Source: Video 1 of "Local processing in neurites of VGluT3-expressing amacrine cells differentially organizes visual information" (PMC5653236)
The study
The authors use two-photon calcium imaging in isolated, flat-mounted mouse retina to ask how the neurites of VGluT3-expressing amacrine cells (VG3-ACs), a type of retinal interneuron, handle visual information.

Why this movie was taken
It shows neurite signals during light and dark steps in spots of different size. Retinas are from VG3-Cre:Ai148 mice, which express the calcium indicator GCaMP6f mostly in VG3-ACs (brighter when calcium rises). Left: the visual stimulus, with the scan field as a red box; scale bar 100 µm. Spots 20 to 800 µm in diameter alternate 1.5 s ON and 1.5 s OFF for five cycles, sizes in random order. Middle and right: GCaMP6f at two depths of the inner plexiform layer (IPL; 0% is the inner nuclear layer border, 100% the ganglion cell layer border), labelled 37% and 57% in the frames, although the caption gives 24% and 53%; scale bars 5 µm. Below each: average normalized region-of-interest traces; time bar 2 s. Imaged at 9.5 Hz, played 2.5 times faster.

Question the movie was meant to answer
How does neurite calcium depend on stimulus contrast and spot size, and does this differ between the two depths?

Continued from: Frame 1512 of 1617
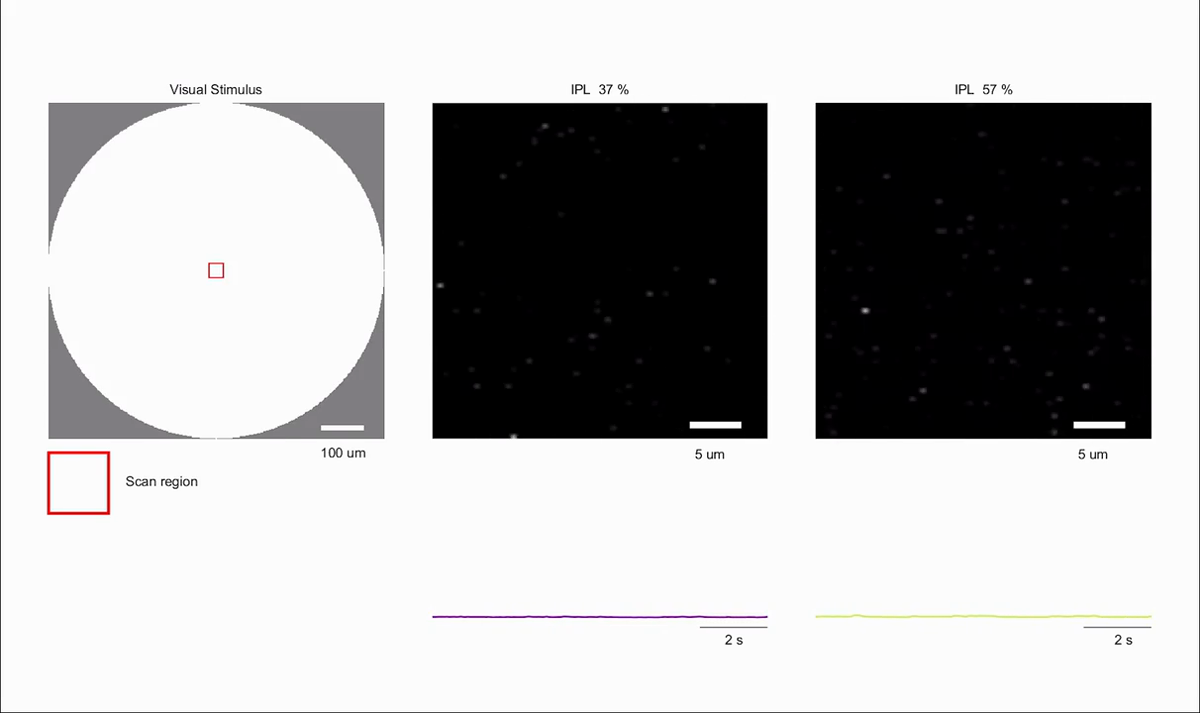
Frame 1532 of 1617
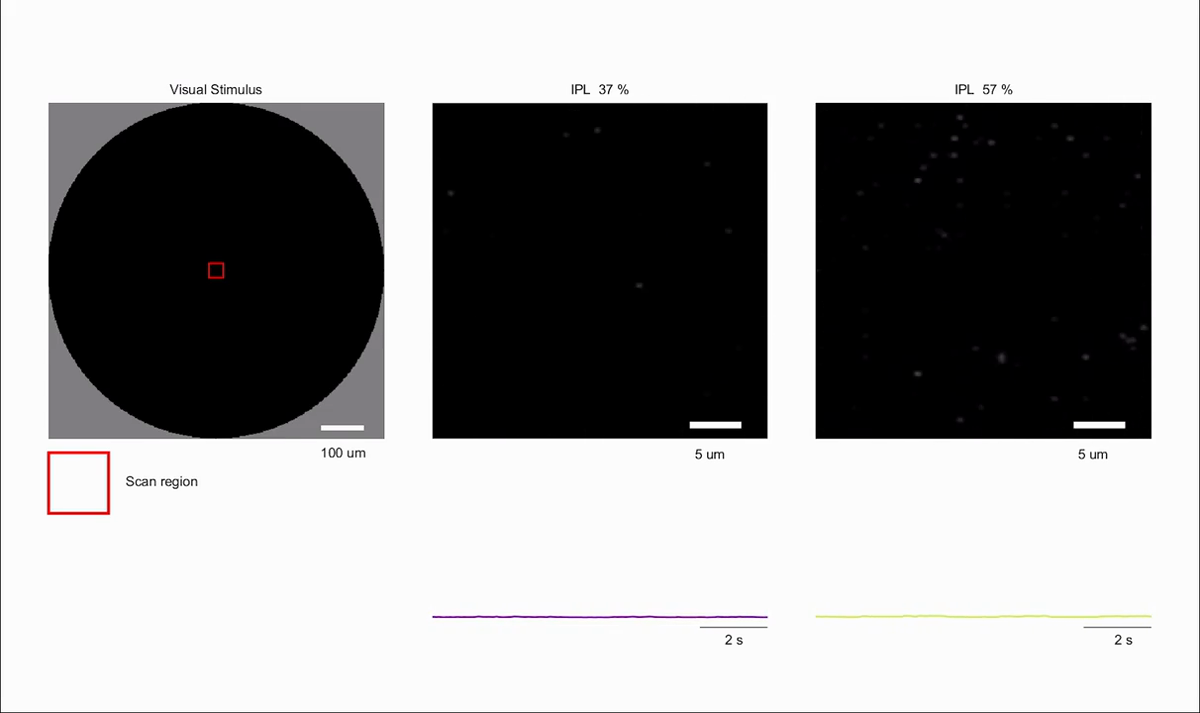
VG3-AC neurites at 57% again let a little ON input through the suppression by the 800 µm spot. A small connected group of puncta is faint early in the white step, clearest near mid-step, and fading before the light goes off, with one punctum still visible just after the dark step begins. The group keeps its position while the surrounding specks come and go, so it is probably real neurite calcium. Its rise and early fade resemble the curtailed escape at 400 µm, as expected if inhibition cuts short what gets through. The average scarcely moves, so little of this calcium spreads.

As the spot turns dark, a loose chain of 57% puncta is visible along another edge. The image was probably scanned partly in light and partly in darkness: specks there are as dense as under white and thin out across the rest of the field. Stimulus light therefore explains the chain better than a local OFF response. Neurites at 37% show only sparse specks and no OFF transient so far.

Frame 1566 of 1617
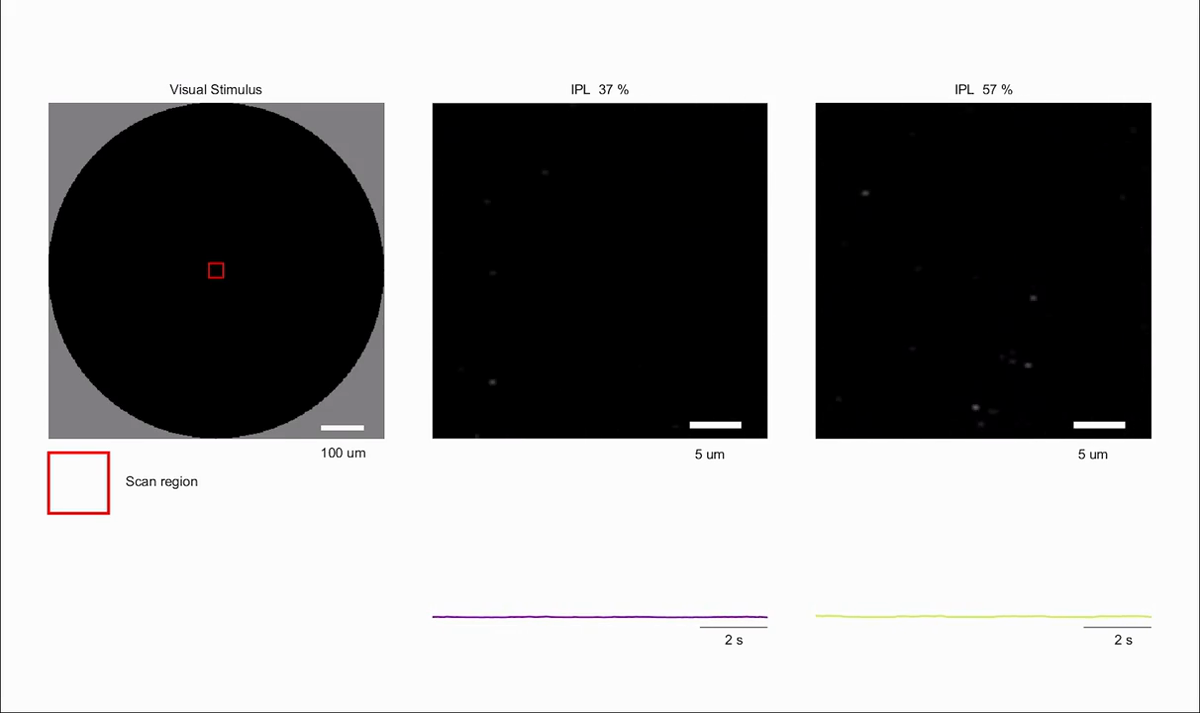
VG3-AC neurites stay suppressed through another full-contrast cycle of the 800 µm spot: neither average shows a clear transient after dark-to-white or white-to-dark reversal. At 57%, the loose chain seen as the spot turned dark was gone within about a quarter of a second, far faster than earlier GCaMP6f transients decayed, which fits stimulus light better than an OFF response.

White light then reveals puncta near one edge of the 57% field early in the step. The light evidently came on partway through an image, because specks first fill only the part of the field at that edge and spread everywhere a moment later, so many of these puncta are probably stimulus light. The small connected group does brighten within them, about a quarter of a second into the step, and is less distinct later, so its timing varies from step to step. One spot in that region stays visible in darkness too, so it is poor evidence of an ON response.

In the new dark step, 37% again shows only a few isolated specks, with no coordinated OFF recruitment. At 57%, no chain appears.

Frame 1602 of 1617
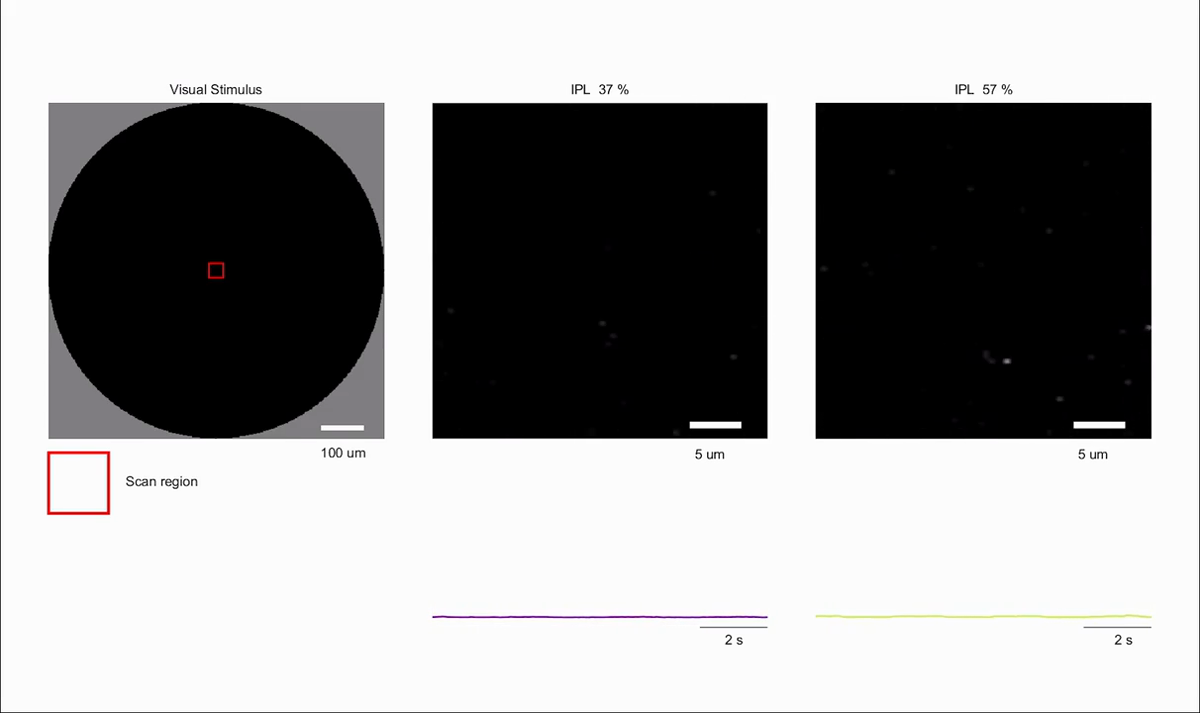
VG3-AC neurites remain suppressed as the 800 µm spot completes another dark-white cycle, with both averages almost flat. At 37%, the dark step recruits no branches; one tiny site brightens early in the white step, then disappears.

At 57%, a short row of puncta near one edge brightens about a quarter of a second into the white step, dims, then brightens again near its end, and puncta lie at about the same place in both dark steps. The neurite there may have resting GCaMP6f signal plus a small, irregular ON response, or mixed ON-OFF input. The final dark step is too recent to judge.

Overall, calcium is OFF-dominated at 37% and ON-favouring at 57% with the 100 µm spot, and falls at both depths as spots grow. Amacrine surround inhibition probably explains this, but its site is unresolved. The earlier, smaller spots complete the curve: at 20 µm both depths stayed silent, and responses were largest between about 50 and 100 µm.

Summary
VG3-AC neurites collect ON and OFF bipolar input in the IPL, while amacrine inhibition probably limits how much calcium that input raises. The notes cover about 75 s of stimulus time (a 3 s cycle spans about 36 frames; times run from frame 706).

With the 100 µm spot (0–13 s), dark steps drove large transients at 37% and white steps drove the larger ones at 57%. Each depth kept a small response to its non-preferred step, and calcium fell before the step ended. At 150 µm (14–29 s), preferred peaks dropped to about a quarter to a half at 37% and about half at 57%. At 200 µm (30–45 s), OFF transients almost vanished at 37%, while a few 57% branches still responded. At 400 µm (45–60 s) and 800 µm (61–75 s), both averages stayed nearly flat, with only scattered local responses. A burst at 57% near the grey return after the 200 µm series (frame 1242) showed that these neurites could still signal calcium.

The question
Contrast preference differs clearly by depth: OFF-dominated at 37%, ON-favouring but mixed at 57% (frames 706–859). It also depends on size: with a roughly 50 µm spot shown earlier, 57% answered dark steps at least as strongly as white ones (310–486), and favoured white from 75 µm up. Size tuning is steep. A 20 µm spot evoked nothing at either depth (121–297), responses were largest from about 50 to 100 µm, and both depths fell from 150 µm on, proportionally sooner at 37%. Somatic recordings of VG3-ACs likewise find smaller OFF than ON receptive-field centres, and surround inhibition acting both before and after the bipolar synapse (PMC4467229). The movie itself does not locate that inhibition. This is one field per depth, with disputed depth labels, and normalized traces do not compare absolute calcium between depths.

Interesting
1. At 57%, sites micrometres apart kept different contrast preferences while the average was suppressed (1102–1218). Local mixtures of bipolar input could explain this, with little spread between them; modelling of VG3 arbors gives a functional length constant of about 19 µm, probably set by inhibitory shunting (PMC10997783). I am moderately sure the sites differ, but not that they share a cell. Sparse labelling, glutamate imaging and reconstruction of the same branches would test it.

2. Neurites at 57% burst in the grey after the 150 and 200 µm series, but also in unbroken grey before any spot (frame 109), and not after the 100 or 400 µm series. At 109 and 1242 the 37% background changed at the same moment, so a splice between recordings, with laser-driven ON excitation or the tail of another trial, is more likely than a response to the grey step. Continuous scanning with varied grey delays would settle it.

3. Sites that escaped suppression at 400 µm differed in timing: one connected group peaked within about half a second of white, while an edge chain flashed about 1.25 s into two of the steps (1339, 1411). Inhibition timed differently between sites is possible. My confidence is low, because scattered specks double under large white spots and follow the scan lines at the transitions, so stimulus light probably adds to the image. Faster imaging with the stimulus light better excluded, and blocked GABA or glycine receptors, would test it.

